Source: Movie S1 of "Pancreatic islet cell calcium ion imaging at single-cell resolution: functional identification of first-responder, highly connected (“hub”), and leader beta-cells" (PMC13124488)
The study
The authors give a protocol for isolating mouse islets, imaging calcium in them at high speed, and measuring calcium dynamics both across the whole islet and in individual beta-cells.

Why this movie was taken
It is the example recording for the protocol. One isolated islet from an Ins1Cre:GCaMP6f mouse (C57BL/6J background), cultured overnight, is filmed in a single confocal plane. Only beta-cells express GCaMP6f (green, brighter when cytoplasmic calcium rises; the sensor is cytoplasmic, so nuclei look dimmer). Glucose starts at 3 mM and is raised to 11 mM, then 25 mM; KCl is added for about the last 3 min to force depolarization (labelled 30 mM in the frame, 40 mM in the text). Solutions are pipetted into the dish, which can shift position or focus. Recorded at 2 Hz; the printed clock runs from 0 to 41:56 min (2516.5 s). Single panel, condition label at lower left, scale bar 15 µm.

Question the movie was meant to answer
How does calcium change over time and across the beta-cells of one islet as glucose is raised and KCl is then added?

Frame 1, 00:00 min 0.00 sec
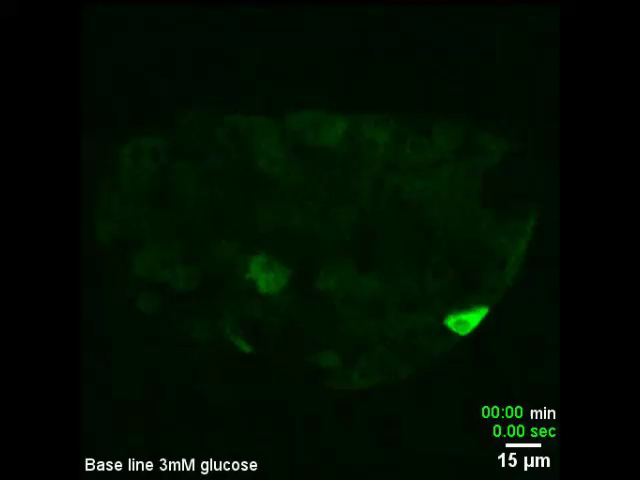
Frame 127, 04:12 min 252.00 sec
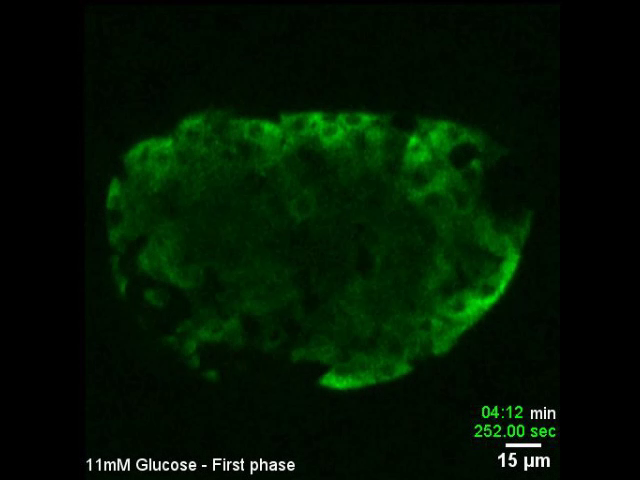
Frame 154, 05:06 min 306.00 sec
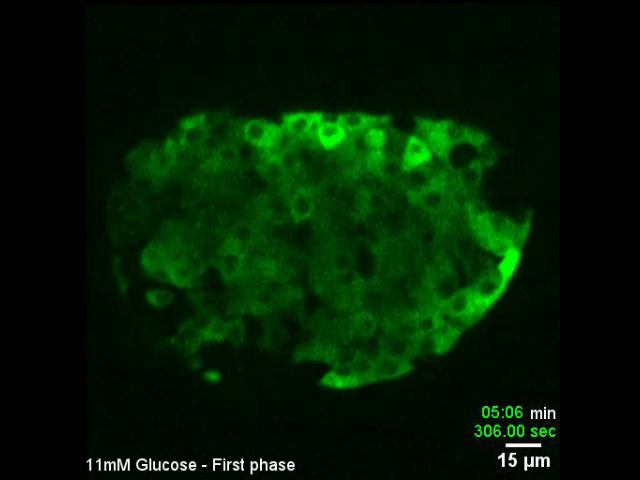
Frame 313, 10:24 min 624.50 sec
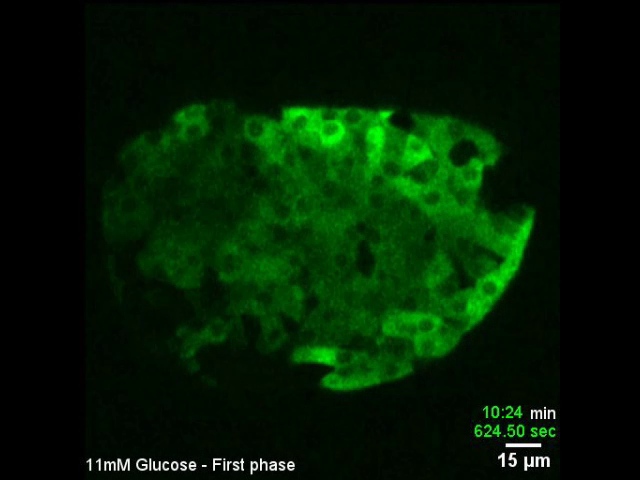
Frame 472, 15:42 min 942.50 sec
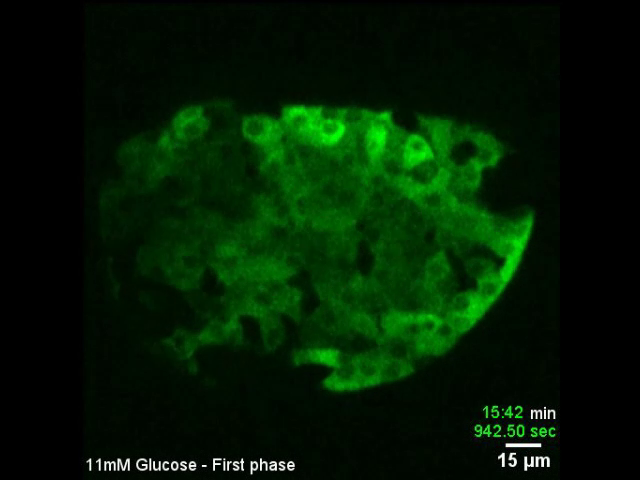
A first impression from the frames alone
The interior cell active at 3 mM appears to lie where calcium later resists every shared trough. Seen: a compact central-left cell is active at 3 mM (frames 1, 36, 72) and is no longer visible at frame 108, just after the 11 mM switch. A patch within about one cell diameter of it, by eye, is the brightest interior region in the troughs at frames 520-523 and 865, and faintly at 611. The notes describe the cell and the patch separately and never link them. Extra sensor alone fits poorly, because the spot flickered and is at most modestly brighter than its neighbours on the 11 mM plateau. Inference: a beta-cell with a low firing threshold could fire alone when neighbours are clamped by open KATP channels, then repolarize last and hold its coupled neighbours up. Known background: whether special cells steer islet activity is debated. Identity by registered tracking is not yet shown.

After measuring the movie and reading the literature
Low-glucose-active beta-cell resists shared calcium pauses
In one mouse islet, a single cell-sized interior spot that fires in low glucose loses little of its calcium signal in 11 later pauses shared by its neighbours, but there is no sign that it holds those neighbours up.

Beta-cells in an islet mostly rest together in low glucose and, in high glucose, rise and pause together. Is the interior cell active at 3 mM the patch that stays bright in later pauses? Coupling, voltage and focus could not be tested, and only one frame per 6 s was available, so the cause stays open.

The location claim holds, for one spot in one islet. XY shift is 0-1 px. At 3 mM the spot averages 54 units against a median of 11.5 in 106 other regions, and its core swings between 31 and 85, so it is not a static bright object. In 11 pauses it keeps 84-98% of its plateau light. It ranks first of 51 interior regions in 10 of 11 pauses and second of 107 in the whole islet by median. The best-resisting pixels overlap its 3 mM outline by 63-80%, against 19% by chance; the 25 mM pattern sits about 6 px up and left, within a cell.

'Every trough' is too strong. At f421 it ranks 23rd because half the islet did not pause. Its core does dip in all nine 25 mM pauses. It ranks only 14-27 in the early 25 mM oscillations and falls to or near neighbour level after each addition, where focus and calcium could not be separated.

The mechanism does less well. Nearby regions retain 0.66 against 0.60-0.63 farther away, and the f421 excess falls off like the 3 mM spot, so there is no clear hold-up. Its minimum is never later than the islet's: same sample in 8 of 11 pauses, one earlier in 3. It returns to plateau sooner than most (rank 5 of 107). I favour an excitable, weakly coupled cell at about 45%. Against this, its correlation with the islet at 25 mM is 0.85, rank 23 lowest of 107; leaked neighbour light could cause that, but the fraction is unknown. A stressed cell is not excluded.

It is not a rule: 0 of 4 other patches with clear 3 mM transients resist consistently, and 3 mM activity barely predicts retention elsewhere.

Figs 1-4 were opened. The Fig 2C raster almost certainly contains this spot as a row flashing at 3 mM, but passages read do not discuss it, and Fig 4I does not visibly mark it as hub or leader. The nearest opened paper, PMC5040430, predicts lone basal activity in uncoupled model cells; PMC8988149 notes persistently active cells in slices. What remains new is one recorded spot showing both behaviours. Full 2 Hz data and more islets are needed.

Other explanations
1. Stressed or calcium-loaded cell (about 20%). For: similar core brightness at 3 mM peak 85, plateaus 88, f421 81, f523 87. Against: fast swings at 3 mM; rises to 106 in KCl. Not excluded.
2. Normally coupled low-threshold cell that resists by its own drive without visibly supporting neighbours (about 15%). For: in step at 25 mM. Against: lone firing at 3 mM, where coupling should quiet it.
3. Low-threshold cell that supports neighbours and repolarizes last (about 10%). For: early return to plateau; 0.66 vs 0.60-0.63 nearby. Against: no clear spread, no late minimum; no leader or hub mark there by eye in Fig 4I.
4. Extra sensor or stable out-of-focus emitter (about 5%). Against: flickers at 3 mM; 3 mM/plateau 0.73 vs median 0.17, max 0.34; KCl excess over ring 4 units.
5. Adjacent cell at almost the same XY after a focus change (about 5%). For: 6 px offset at 25 mM; possible focus change at f97-115 and f541-600, not resolved. Against: 63-80% outline overlap.

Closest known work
Nearest: PMC5040430 (passages opened): simulated uncoupled cells with channel noise show short calcium peaks at basal glucose while coupled islets stay silent. Same: lone basal activity. Differs: a model, no shared pauses. Left as new: one recorded spot doing both.
PMC8988149 (passages opened): in slices some cells stayed active 20-40 min after stimulation, mainly C57BL/6N and NMRI. Differs: not followed through pauses.
PMC5031557 (passages opened): hubs precede and outlast followers. Differs: highly connected; no late fall or support seen here.
PMC9506623 (passages opened): first responders, excitable and less coupled (abstract). Differs: defined by response to a glucose rise.
PMC11820133 (passages opened): early-phase cells depolarize and repolarize first. Differs: defined by phase.
Abstract only: PMC8118513, PMC11204215.

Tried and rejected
Rejected or unlikely: XY drift; stable emitter or excess sensor. Looked for and not found: spread to neighbours; later minimum. General rule: right-rim cell bright at frame 1 rises 2.65-fold at f523 but retains 0.44-0.92 in other pauses; patches at x,y (145,262), (239,342), (208,382) are erratic, 0.18-1.22. My earlier wording that the cell runs mostly on its own was narrowed: its synchrony with the islet is not unusually low. Inconclusive: focus test near f100 and f541; bleed-through fraction. Literature searches 11, 12, 19, 20, 24-26, 30, 31 gave no report linking the two behaviours; only titles and openings were screened.

